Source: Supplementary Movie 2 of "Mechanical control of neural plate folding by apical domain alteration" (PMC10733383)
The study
The authors examine the shape and size of the apical (outer) cell surfaces in the Xenopus laevis neural plate and in gastrula ectoderm, using fixed embryos, live imaging and mechanical models of epithelia.

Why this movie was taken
Gastrula ectoderm serves as a simpler tissue in which contractility is raised experimentally. RNA for GFP-Lmo7 (100 pg), a GFP-tagged myosin II-interacting protein, was injected into the four animal blastomeres of a 4-cell embryo to give uniform expression. Filming starts around stage 11, looking at the animal side on a Zeiss AxioZoom fluorescence stereomicroscope. Single grey-scale panel; brightness is GFP-Lmo7 signal. The printed clock runs from 00:00 to 03:36 (hours:minutes) over 28 frames, about 8 min apart. No scale bar is given. Unsure: the supplement lists 10 min intervals and 4 h for this movie; the clock instead fits the timing listed for the 3xGFP-ZO1 control movie, but caption and file order point to GFP-Lmo7.

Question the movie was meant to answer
How, if at all, do the apical areas of individual cells and their neighbours change over time when all cells express GFP-Lmo7?

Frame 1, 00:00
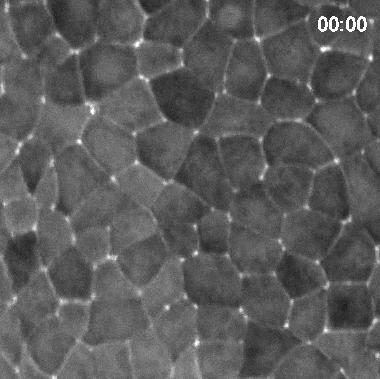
The superficial ectoderm of the gastrula is a one-cell-thick epithelium covering deeper cells, and here we look down on its apical surfaces. Each cell is ringed by apical junctions, where cadherin adhesion couples its actomyosin belt to those of its neighbours. Because the sheet is continuous, a cell that shrinks its apex pulls on adjacent cells, which must stretch, shrink too or rearrange. In other work, Lmo7 binds myosin II and promotes its junctional recruitment, raising contractility. Expressing it throughout the ectoderm therefore asks whether cells with broadly similar stimulation shrink together or diverge into small and expanded apices.

At the start the sheet is intact and fairly relaxed. Most cells are broad polygons of moderately varied area, with a few small ones, and no strongly constricted apices stand out. The GFP signal, taken to be Lmo7, lines borders thinly and concentrates at vertices where three or more cells meet, sites that carry tension from several junctions. Much remains diffuse in the cytoplasm, at levels that differ between cells, probably from uneven RNA inheritance or cell thickness. Some borders already bow, suggesting unequal tension or pressure between neighbours, but a single frame cannot show whether any cell is contracting.

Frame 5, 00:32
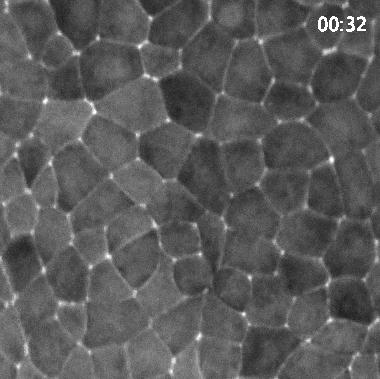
The clearest event is a cell division, so the first new small apices arise by splitting rather than by constriction. A broad cell near the centre of the sheet is still whole at first, pinches across its apex by about 00:16, and forms two small, rounded daughters by 00:32. The neighbour on one side of the furrow stretches into a narrow wedge whose tip reaches between them. This is expected if the contractile actomyosin ring stays coupled to adjacent cells through cadherin junctions, so that closing it drags the neighbour inward without opening a gap.

Away from the division, most cells keep their neighbours and approximate areas, with only slight bending of borders. Some borders look crisper, which could mean more Lmo7 at junctions, but focus could explain it. There is no convincing progressive apical constriction yet; any Lmo7-driven response is still slight, or balanced between similarly contractile cells.

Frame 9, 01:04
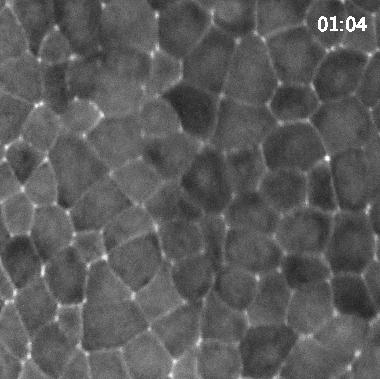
Cell division is still the main source of new small apices, now as a local cluster in which three adjoining cells cleave in quick succession. A strongly labelled cell and the neighbour beside it are already pinching at 00:40, and both are split by about 00:48. The large cell bordering both appears divided by 00:56. Neighbours again yield to the furrows: one weakly labelled cell narrows and drives its end between two new daughters, and another draws a corner out toward the second furrow. This supports coupling of the cytokinetic ring to the surrounding junctions. The earlier daughters have widened somewhat, as expected when cells relax and flatten after mitosis, so their small size was partly temporary.

Elsewhere, one small, weakly labelled cell looks more compact with a crisper rim, and another has narrowed slightly. These could be early apical constriction, but the changes are modest, and softer focus by 01:04 prevents a reliable comparison of junctional Lmo7. Most undivided cells keep their areas.

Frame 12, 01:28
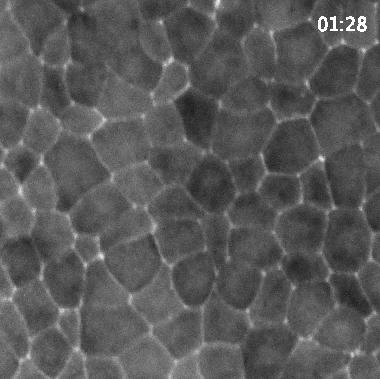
Several apices are now shrinking without dividing, so a sheet in which all cells were given Lmo7 begins to diverge rather than contract evenly. The clearest is an ordinary-sized cell beside the broad neighbour of the very weakly labelled one: it loses about a quarter of its area in this interval as its vertices draw together, and will be called the collapsing cell. The small cell wedged among larger cells on the opposite side of the sheet loses a similar share, and a weakly labelled cell near the margin narrows. The very weakly labelled cell, although large, also yields a little. This fits cortical myosin winning local tugs-of-war, in small and larger cells alike, though myosin itself is not visible.

The compact cell beside the very weakly labelled one is harder to read. It shrinks abruptly by 01:12, just as an adjoining cell appears to cleave, then holds its size to 01:28, so furrow tension may have contributed. Division continues elsewhere too: a tall cell pinches by 01:12 and is two daughters by 01:20, its furrow drawing the flanking neighbours inward. The first pair of daughters keeps widening, unlike the shrinking cells, which suggests that the latter are not simply recovering from mitosis. Most large cells show no clear compensating expansion yet.

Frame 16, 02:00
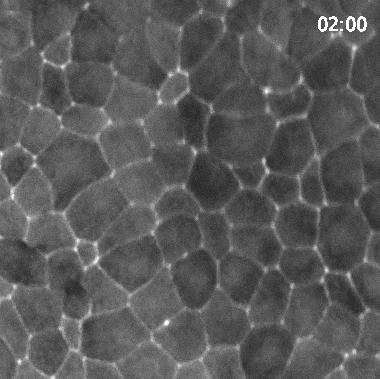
Apical constriction is now convincing in several cells, so the sheet is diverging rather than contracting evenly. Between 01:28 and 02:00 the compact cell and its very weakly labelled neighbour each lose about a third of their area, and the collapsing cell slightly more, becoming a small triangle. The wedged cell and a small cell near the margin, beside a large apex, each lose about a fifth to a quarter. The compact and wedged cells now have GFP-Lmo7-rich rims as well as vertices. The broad cell, bordered by both the very weakly labelled and the collapsing cell, widens by nearly a fifth, the first clear hint that one apex gains area as others lose it. Probably, denser junctional Lmo7 recruits more myosin per unit of perimeter, reinforcing shrinkage, but a shortening border would also concentrate Lmo7 passively.

Mitosis adds small apices separately. A tall cell near the wedged one is still whole at 01:52 and hourglass-shaped by 02:00, with flanking neighbours extending corners toward its furrow. A large rounded cell beside a small, flattening cell on the other side of the broad one also cleaves in this 8-min step. The flattening cell loses about a seventh of its apex at the same moment, so the division next door is probably deforming it. Most other cells change much less.

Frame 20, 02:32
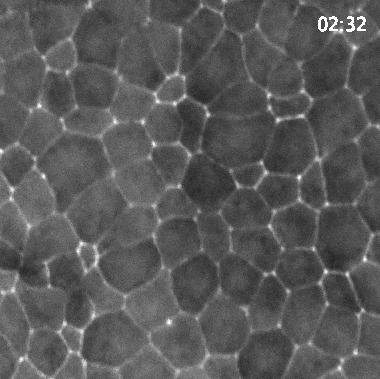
Constriction stays confined to a minority of apices, but it now also advances in cells that started large. The compact cell barely changes, while the very weakly labelled cell and the collapsing cell lose a further tenth or so. A kite-shaped cell touching the very weakly labelled one loses about a fifth, continuing a shrinkage that began before this interval, so several constricting apices adjoin one another. The wedged cell narrows within a thick GFP-Lmo7 rim, but also tapers toward the freshly divided cell, so furrow tension may be reshaping it. The broad cell widens only slightly.

The largest change in an undivided cell is in the flattening one, which loses about a third of its apex as its long borders draw together. A faint border now outlines the rounded daughter above it, left by the division near 02:00, and that daughter may be helping compress it. Division again makes the fastest changes: the hourglass cell resolves into two daughters, and a large cell at the margin pinches from about 02:08 into two by 02:32. The cell next to that furrow stretches toward it, enlarging without any contractile loss of its own.

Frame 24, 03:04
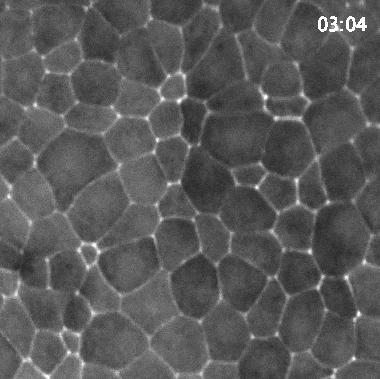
With no clear new cleavage in this interval, gradual divergence becomes easier to see: a few small apices keep contracting while several larger ones yield. The wedged cell loses the taper that pointed toward its divided neighbour and becomes a smaller, compact apex. Because it keeps shrinking after that furrow closed, its own constriction is probably the main cause. The small marginal cell beside a large apex loses about a fifth of its area, the compact cell about a tenth, and the very weakly labelled cell shortens and narrows. A large dim cell next to the broad one lengthens along its far side, and one of the largest apices, near the opposite margin, widens by about a sixth. This is consistent with area passing between neighbours, although growth of a large apex could also precede its own mitosis.

The flattening cell is compressed only slightly further. Its lower border stays rich in GFP-Lmo7 while its upper border moves toward it as the rounded daughter above widens, supporting the suggested push from post-mitotic spreading. The collapsing cell barely changes, and the weakly labelled marginal cell that had narrowed earlier widens again, so shrinkage is not always progressive and small size alone does not commit an apex to constriction.

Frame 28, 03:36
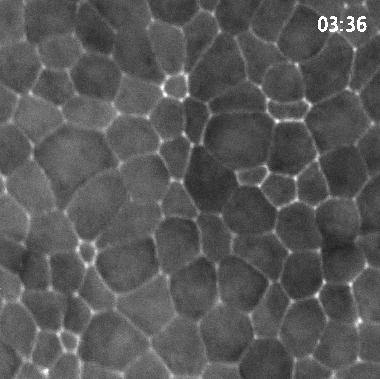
Constriction is slowing in the smallest apices but has not stopped everywhere. The wedged cell no longer changes in area, and the compact and very weakly labelled cells lose less than a tenth, while the first two keep GFP-Lmo7-rich rims. Probably their junctional tension is now nearly balanced by neighbours' resistance and crowding of their own cortex. The collapsing cell, which had paused, loses about another quarter and becomes a flat sliver beside the broad cell. The flattening cell still thins slightly, its upper border bowing inward beneath the rounded daughter.

The fast event is again mitosis. One of the largest apices, which had kept widening, stays whole until 03:28, then pinches deeply by 03:36, with a neighbour's corner drawn toward the furrow. So even a broad apex can be lost as a large unit by division, independently of constriction, and part of its earlier widening may have been preparation for mitosis rather than passive stretch.

Overall, area diverges clearly but in a minority of cells: some contract to well under half their starting area, a few large neighbours yield, and many change little. Without a matched control, this movie cannot show how much of that divergence Lmo7 causes.

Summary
The superficial ectoderm is a continuous epithelium whose apical actomyosin belts are joined at cadherin junctions, so area lost by one cell must be absorbed nearby. At 00:00 the apices were moderately varied and GFP-Lmo7 was concentrated at vertices. Until about 01:04, new small apices came mainly from division. One cell divided by 00:32 and three adjoining cells cleaved around 00:40–00:56, with neighbours drawn into the furrows. From about 01:04, several cells, some small and some large, shrank gradually without dividing, and by 02:00 the compact and wedged ones had rims rich in GFP-Lmo7. Shrinkage slowed by 03:36 in most of them, although the collapsing cell was still losing area; none left the surface. Meanwhile some large apices widened, and others split, one as late as 03:36. Probably, cortical myosin drives the gradual shrinkage while neighbours' resistance limits it; neither myosin nor force was measured. Division beside it and post-mitotic spreading probably helped flatten at least one cell.

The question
The movie answers this partly. Apical areas diverge rather than shrinking uniformly. Between 00:00 and 03:36 the compact cell, the wedged cell, the small marginal cell beside a large apex and a kite-shaped cell lost about 60–65% of their area, the very weakly labelled cell about two thirds, and the collapsing cell nearly 80%. The undivided broad cell between several of them grew by about a third after 01:04, mostly before 02:10, and another large apex grew by about half before it cleaved. Many cells changed little, and one that narrowed later widened again. Neighbour expansion fits mechanical coupling, but area transfer was not measured. Division also creates small apices, so lineages must be tracked. The companion movie captioned as the ZO1 control shows many divisions but, by eye, no comparable set of tiny thick-rimmed apices. However, its clock fits the timing listed for GFP-Lmo7, and this movie's fits the control, so either the timings or the files are exchanged. Lmo7's contribution therefore cannot be firmly assigned.

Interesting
First, GFP-Lmo7 marks whole rims of the smallest cells by 02:00–03:36, whereas vertices dominate at 00:00. This could be feedback recruiting myosin, or passive concentration as borders shorten. A companion movie with untagged-fluorescence Lmo7 and a ZO1 reporter also shows a tiny apex with a dense ZO1 rim, so the enrichment need not be specific to Lmo7. I am confident of the pattern, not its cause. Imaging Lmo7 with a membrane marker and myosin, then cutting junctions by laser, would separate these. Medial cortex should be imaged too, since Lmo7 has been reported to raise medial apical F-actin (PMC12448316).

Second, starting size and total signal predict constriction poorly. The cell with very weak cytoplasmic signal at 00:00 was among the largest apices yet lost about two thirds of its area, and the collapsing cell began larger than the compact or wedged cells. Junctional pool or neighbours may matter more. Confidence is moderate, because cell thickness affects brightness. Mosaic expression with a co-injected volume marker would test it.

Third, constricting cells are not all isolated. The compact, very weakly labelled and kite-shaped cells adjoin in a row, and the collapsing cell touches another cell that lost about half its apex, while the wedged and marginal cells sit among larger apices. Tension might spread to neighbours in some places and stretch them in others, but chance and divisions could give the same pattern; confidence is low. Spatial statistics against shuffled cells, and optogenetic constriction of single cells, would test this.

